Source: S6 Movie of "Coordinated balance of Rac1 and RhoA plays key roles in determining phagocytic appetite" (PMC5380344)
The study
The authors use FRET biosensors to follow the activities of Rac1 and RhoA in living phagocytes during the uptake of apoptotic cells or PS-exposing targets. The phagocytes are L/Stab-2 cells, a cultured line stably expressing the phosphatidylserine receptor stabilin-2.

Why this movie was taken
It gives a closer view of a cell carrying the RhoA biosensor (Raichu-RhoA/K-Ras-CT, membrane-targeted) after an excess of dexamethasone-treated, apoptotic mouse thymocytes was added; signal was measured in regions of interest. The thymocytes do not carry the biosensor. One panel, pseudo-coloured for the FRET/CFP ratio: red end of the scale is high ratio (more active RhoA), blue end is low; in this display mode brightness follows signal intensity. No clock, scale bar or region outlines are seen in the two frames checked. The interval is not stated for this file; related whole-field movies used 30 s, which for 121 frames would be about 60 min. The file is identified from its caption and number; the frames carry no biosensor label.

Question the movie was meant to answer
Does RhoA activity change in the phagocyte after apoptotic cells are added, and if so when and where in the cell?

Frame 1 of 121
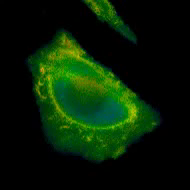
This phagocyte is an L cell expressing stabilin-2, a receptor that recognises phosphatidylserine on dying cells. Its membrane-anchored Raichu-RhoA sensor reports the local balance between GEFs, which load RhoA with GTP, and GAPs, which promote GTP hydrolysis. Active RhoA in the sensor binds the adjoining effector domain, raising FRET. In many cells RhoA drives actomyosin contraction through ROCK, while Rac1 drives the actin protrusions that wrap a target. Earlier work in other phagocytes found that RhoA signalling can restrain apoptotic-cell uptake, so the question is whether contact or engulfment shifts it, and where.

The cell is now well spread, with angular corners probably held by adhesions. RhoA activity is mostly intermediate, higher around the large central oval and toward one corner, lower within parts of the oval and at the thin margins, where weak signal makes the ratio less reliable. The oval is probably the nucleus, its rim formed by sensor on perinuclear membranes, though a large vacuole or an already internalised target cannot be excluded. Small ring-shaped profiles near one edge are probably endocytic vesicles carrying sensor. Thymocytes lack sensor and would be dark, so I cannot identify one or call a cup; this frame is only the reference state.

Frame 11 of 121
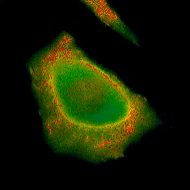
The RhoA sensor in the phagocyte shifts toward the active state at once, most simply read as GEFs outpacing GAPs. The ratio climbs from the first frame, makes more than half of its rise by frame 5 and then slows, strongest in the perinuclear cytoplasm, the upper corner and near the right-hand end of the oval; it stays lower at the thin margins. The neighbouring cell rises in step, so the cause is probably shared: a soluble signal or the disturbance of adding thymocytes, rather than one contact site. However, the ratio also rises inside the oval, where membrane-anchored sensor should be scarce, so CFP bleaching or drifting focus could contribute.

The phagocyte keeps its spread area and corners, so any extra RhoA-GTP has not yet produced obvious contraction. The small rings fade and the band crossing the oval gives way to one continuous rim, by movement or refocusing, and this happens during the steepest part of the rise. The single rim supports a nucleus; the dim round area inside could be a nucleolus or an overlying thymocyte. I see no cup closing.

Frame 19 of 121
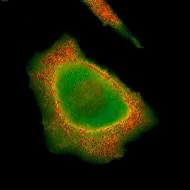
RhoA activation in the phagocyte now spreads through the cytoplasm. Beneath the nucleus, a small high-ratio streak widens into a broad patch reaching toward the lower edge, while activity also climbs at both nuclear ends and along the left flank. The thin margins stay low. The neighbour rises too, so a shared stimulus still fits better than a single contact.

The interior of the oval changes much less than the cytoplasm. That argues against uniform CFP bleaching as the whole explanation, though thickness and background could still skew the ratio.

The cell also begins to change shape modestly: its lower and upper-left edges bow inward between corners that largely hold, and the neighbour's tip narrows to a thin process. This would fit RhoA–ROCK–myosin tension pulling against adhesions, but local loss of protrusion could look the same, and myosin is not imaged. The dim round area keeps its place within the oval, favouring a nuclear feature over a loose thymocyte. No engulfment is visible.

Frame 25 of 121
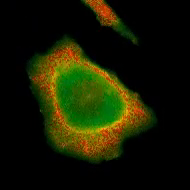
RhoA activity in the phagocyte reaches a plateau: the cell-wide level stops climbing, but its parts are no longer in step. The cytoplasm beneath the nucleus gains most and the lower-left corner, which had lagged, rises too, while the upper-left lobes, among the first to rise, already begin to fall. GEF and GAP activity probably shift balance at different times across the cell, though thicker cytoplasm beneath the nucleus could also favour a high reading. Small high-ratio spots there shift from frame to frame, so I would not call them stable signalling sites. The thin margins stay low.

The cell gradually loses its angular shape: the lower-left corner rounds off, the right corner blunts slightly, and the dip in the lower edge fills out, while a separate notch between the lower lobe and the right corner deepens. Probably an adhesion at the lower-left corner yields under tension, with some cytoplasm or membrane moving into the dip. The neighbour's thin tip also shortens and blunts, while its body stays high, so modest retraction is shared by both cells.

The nuclear outline shortens slightly and its rim becomes more diffuse, which fits either rounding or a focus shift. No cup or internalised thymocyte is identifiable.

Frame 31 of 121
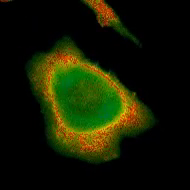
RhoA activation in the phagocyte stops spreading and recedes modestly. The ratio falls to intermediate along the left flank and most strongly in the upper corner, leaving a narrower high zone around the nucleus and in the cytoplasm beneath it, which has not fallen. GAP activity may be catching up with GEFs at the periphery, but thinning cytoplasm or sensor moving inward with membranes could look similar. The nuclear interior drops slightly too, so part of the fall may be optical. The neighbour's body stays high, the first hint that the cells are no longer changing in step.

The phagocyte keeps losing spread area slowly, about 2% over this interval, without rounding up. The dip in its lower edge stays filled, while the notch between the lower lobe and the right corner deepens by about a third, probably by local withdrawal between two held points. Tiny spikes roughen the upper-right margin, probably microspikes or retraction fibres, while the neighbour's tip thins and re-extends a little. A sliver of signal, high in ratio for a few frames, appears at the edge of view; it is probably part of another sensor-bearing cell rather than a thymocyte, but too little is seen to say more. No cup is visible.

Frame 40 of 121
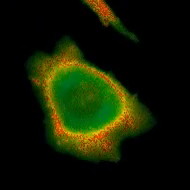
The phagocyte's RhoA activity keeps declining across most of the cytoplasm, so what remains high becomes more localised. The ratio falls in the upper-left lobes, the right corner and the lower lobe, while the zone beneath the right part of the nucleus largely holds and a small high-ratio patch builds beside the nucleus at its lower-left end. Local GEF activity could sustain these zones, but sensor also becomes brighter at the lower-left end, so membranes packing around the nucleus could do so too.

A new focus also forms on the left flank, just below the upper-left lobe. It starts as a tiny spot at the cell edge, then becomes a short high-ratio streak reaching inward. Because it persists and grows, it is more than flicker; it is probably a membrane fold or ruffle, or a local contractile site. A thymocyte contact is possible, but no dark target or cup marks one.

The cleft between the two upper lobes deepens and the neighbour's tip retracts and thickens. The other corners hold, but the phagocyte's spread area keeps shrinking slowly, again by about 2%, and its nuclear outline becomes a little rounder. No uptake is visible.

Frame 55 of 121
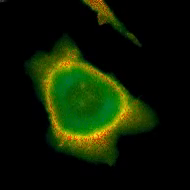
RhoA activity in the phagocyte now falls gradually across most of the cytoplasm, consistent with GAPs outpacing GEFs after the earlier rise. The ratio drops in the upper-left lobe, right corner and lower lobe, leaving the highest values in a patchy band hugging the nucleus. The strong zone at the nucleus's lower-left end shrinks and breaks up, with patches persisting beneath the nucleus. The neighbour's body declines too, so the cells look coupled again, favouring a fading shared stimulus, though common optical drift or sensor bleaching could contribute.

The left-flank focus vanishes early, leaving no cup or vacuole. It was brief, so a transient ruffle or fold fits better than lasting thymocyte contact.

Falling activity does not make the phagocyte respread. Its left flank draws closer to the nucleus, a notch marks off the lower-left lobe, and the lower lobe extends to a point, probably around an adhesion. Existing tension or local membrane withdrawal could do this. The neighbour pushes out a small side protrusion, so local remodelling continues. No uptake is identifiable.

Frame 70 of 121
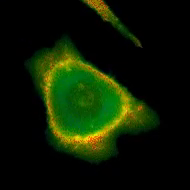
RhoA activity in the phagocyte becomes more local, with no general rise. Beneath the nucleus the high-ratio band breaks into shifting patches; by the end the left part has faded and a cluster persists under the right part, itself a little weaker than before. The upper-left lobe shows only scattered high-ratio specks while its average stays low, so the earlier decline has slowed there rather than reversed. Uneven GEF and GAP activity could explain this, as could movement of sensor-rich membranes. A small high-ratio spot in the right corner is too new to call a signalling site.

The lower lobe loses its pointed tip: the point frays into fine spikes, then the edge rounds and draws inward. Probably an adhesion lets go, leaving brief retraction fibres. No clear RhoA rise appears at that tip, although its thin margin is poorly measured. Meanwhile the cleft between the upper lobes partly fills, suggesting slight local spreading.

The neighbour quickly withdraws its side protrusion while its body stays relatively high. I see no cup or internalised thymocyte, so none of these changes can be tied to uptake.

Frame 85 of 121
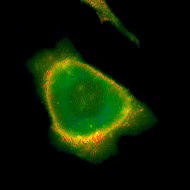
The phagocyte keeps RhoA activity local, now mostly in one persistent zone. Beneath the right part of the nucleus, the high-ratio cluster changes texture but never disperses, and ends compact and strong, while the band to its left flickers. This persistence favours sustained local GEF activity over chance noise, although sensor-rich perinuclear membranes could give the same pattern. The upper-left lobe stays low with a few specks, and the right-corner spot breaks into short-lived specks and a thin streak, so it was not a stable site.

The phagocyte loses about 4% of its spread area. The lower lobe briefly sharpens to a point and then rounds again, suggesting that its attachment is repeatedly made and lost. The lower-left lobe and the flank just above it draw in, and a small notch reopens between them. The neighbour regrows a side protrusion midway through, ending pointed with a raised ratio at its tip, while its long process lowers its ratio and shortens slightly.

Tiny puncta over the nucleus are probably vesicles above or below it; none resembles an engulfed thymocyte, and no cup is visible.

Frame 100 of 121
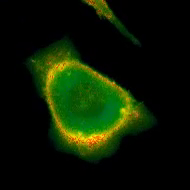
The phagocyte keeps RhoA most active in the cytoplasm beneath the nucleus, but this zone is less fixed than it looked. The compact cluster under the right part loosens into patches, briefly sends short streaks toward the lower lobe, then gathers into a denser band under the middle and right of the nucleus. The ratio there rises modestly, while the nucleus's lower-left end keeps fading, so this is a local change rather than a general one. Local GEF activity that keeps moving would fit, as would shifting sensor-rich membranes.

The upper-left end spreads steadily: the cleft between its two lobes fills until the edge runs nearly straight, probably by actin-driven protrusion. High-ratio specks appear behind that edge late, after most of the filling, so they are unlikely to have started it. A bright patch now persists against the nucleus's right end, probably clustered membranes.

The neighbour withdraws its side protrusion, leaving a ragged edge, while its body regains some high-ratio patches. No cup or engulfed thymocyte is identifiable.

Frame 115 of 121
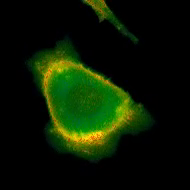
The phagocyte keeps RhoA most active beneath the nucleus without becoming more active overall. The high-ratio band reaches toward the lower lobe early on, pulls back within a few frames, and ends thinner and weaker against the nucleus's lower edge. Pulses of GEF activity countered by GAPs would fit, as would sensor-rich membranes moving out and back.

The upper-left end reverses its spreading: its straight edge holds at first, then dips progressively over the second half of the interval, leaving the uppermost corner as a narrow lobe. High-ratio specks lay behind this edge beforehand, so local RhoA-driven retraction is possible, but they flicker, and failed protrusion would look similar. Meanwhile the lower-left lobe bulges outward, deepening the notch above it, so the cell extends one region while withdrawing another.

The patch at the nucleus's right end becomes broader and more diffuse, favouring loosely clustered membranes over an engulfed body. The neighbour regrows a small pointed side protrusion, and its long process lengthens briefly before shortening and blunting. No cup or thymocyte is identifiable, so this remodelling cannot be tied to uptake.

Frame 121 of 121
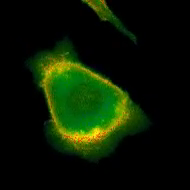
The phagocyte ends with RhoA activity still highest beneath the nucleus, but the level there keeps sinking and is now lower than at any time since the early rise. The band weakens most under its right part, even as bright cytoplasm or membrane there pushes a small bulge into the nuclear outline. A bright bulge without a local gain in activity favours crowded perinuclear membranes over renewed GEF activity. Behind the upper-left edge a thin streak appears in the last frames, probably a membrane fold, with a few high-ratio specks but no rise in the region as a whole. The edge in front of it barely moves.

The right corner smooths and draws in slightly, the lower lobe loses its right shoulder, and the lower-left lobe keeps pushing outward. The neighbour blunts its side protrusion and narrows the tip of its long process, so both cells keep remodelling without rounding up, although the phagocyte now covers about a fifth less area than at the start.

Overall, RhoA activity rises early across the cytoplasm, then declines and becomes mainly perinuclear. The neighbour's parallel early rise fits a shared stimulus or common optical drift. With no visible cup or identifiable thymocyte, the movie cannot link this change to contact or uptake.

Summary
L cells expressing stabilin-2 recognise phosphatidylserine on dying cells. GEFs activate RhoA and GAPs switch it off; in many cells, active RhoA drives ROCK–myosin tension. The interval is not stated; times assume the related movies' 30 s. The RhoA ratio rises from the first frame, steepest before frame 5, and the cell-wide level is highest at about frames 20–24 (10–12 min). The peak is not simultaneous: the upper-left lobe peaks near frame 16 (8 min) and the cytoplasm beneath the nucleus near frames 27–31 (13–15 min). The level then falls quickly to about frame 55 (27 min) and more slowly to the end (about 60 min), leaving the highest ratio in a changing, slowly fading band beneath the nucleus. A neighbouring cell rises early too and later declines. Meanwhile the phagocyte loses about a fifth of its spread area, draws its left flank toward the nucleus and repeatedly extends and withdraws lobes, probably as protrusion, tension and adhesion shift. It never rounds up, and I saw no cup or internalised thymocyte.

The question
The movie answers this partly. RhoA activity changes as one transient wave over most of the cell: up to about 10–12 min, then down, with the zone beneath the nucleus lagging and lasting longest. This matches the companion whole-field movie with apoptotic thymocytes, whose caption puts the peak near 10 min. Whether apoptotic cells cause it is not shown. In the companion movie with fresh thymocytes, the one cell shown also rises over the first 10–15 min and later falls, although display scales may differ, so sizes cannot be compared. The neighbour's parallel rise and the early rise inside the nucleus also leave handling or focus possible; simple one-way bleaching would not explain a rise and fall. No thymocyte contact is identifiable here. In the companion movie with red cells, RhoA activity at a cup is a compact bright focus at a visible target; nothing like that appears here, so this movie cannot place RhoA activity at a phagocytic cup.

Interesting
1. The zone beneath the nucleus peaks late, outlasts the general rise, and finally bulges into the nuclear outline while its ratio falls. It could be sustained RhoA signalling or crowded internal membranes, and the last step favours membranes. I am confident of the timing, unsure of its cause. Test with a non-binding control sensor, Golgi and endosome markers, and z-stacks.

2. The phagocyte does not respread when its RhoA ratio falls; its area keeps shrinking and its left flank stays close to the nucleus (frames 25 to 121). Tension or lost adhesion may outlast the signal. The shape change is clear, the mechanism a guess. Test by imaging myosin and paxillin, with ROCK inhibition after the peak.

3. The neighbour repeatedly grows and withdraws a side protrusion on the same flank (frames 55, 85, 115). It may have a persistent polarity or adhesion site. I am fairly confident of the recurrence, not of an identical site. Test with actin and adhesion markers, a Rac1 sensor, and comparison with cells given no thymocytes.

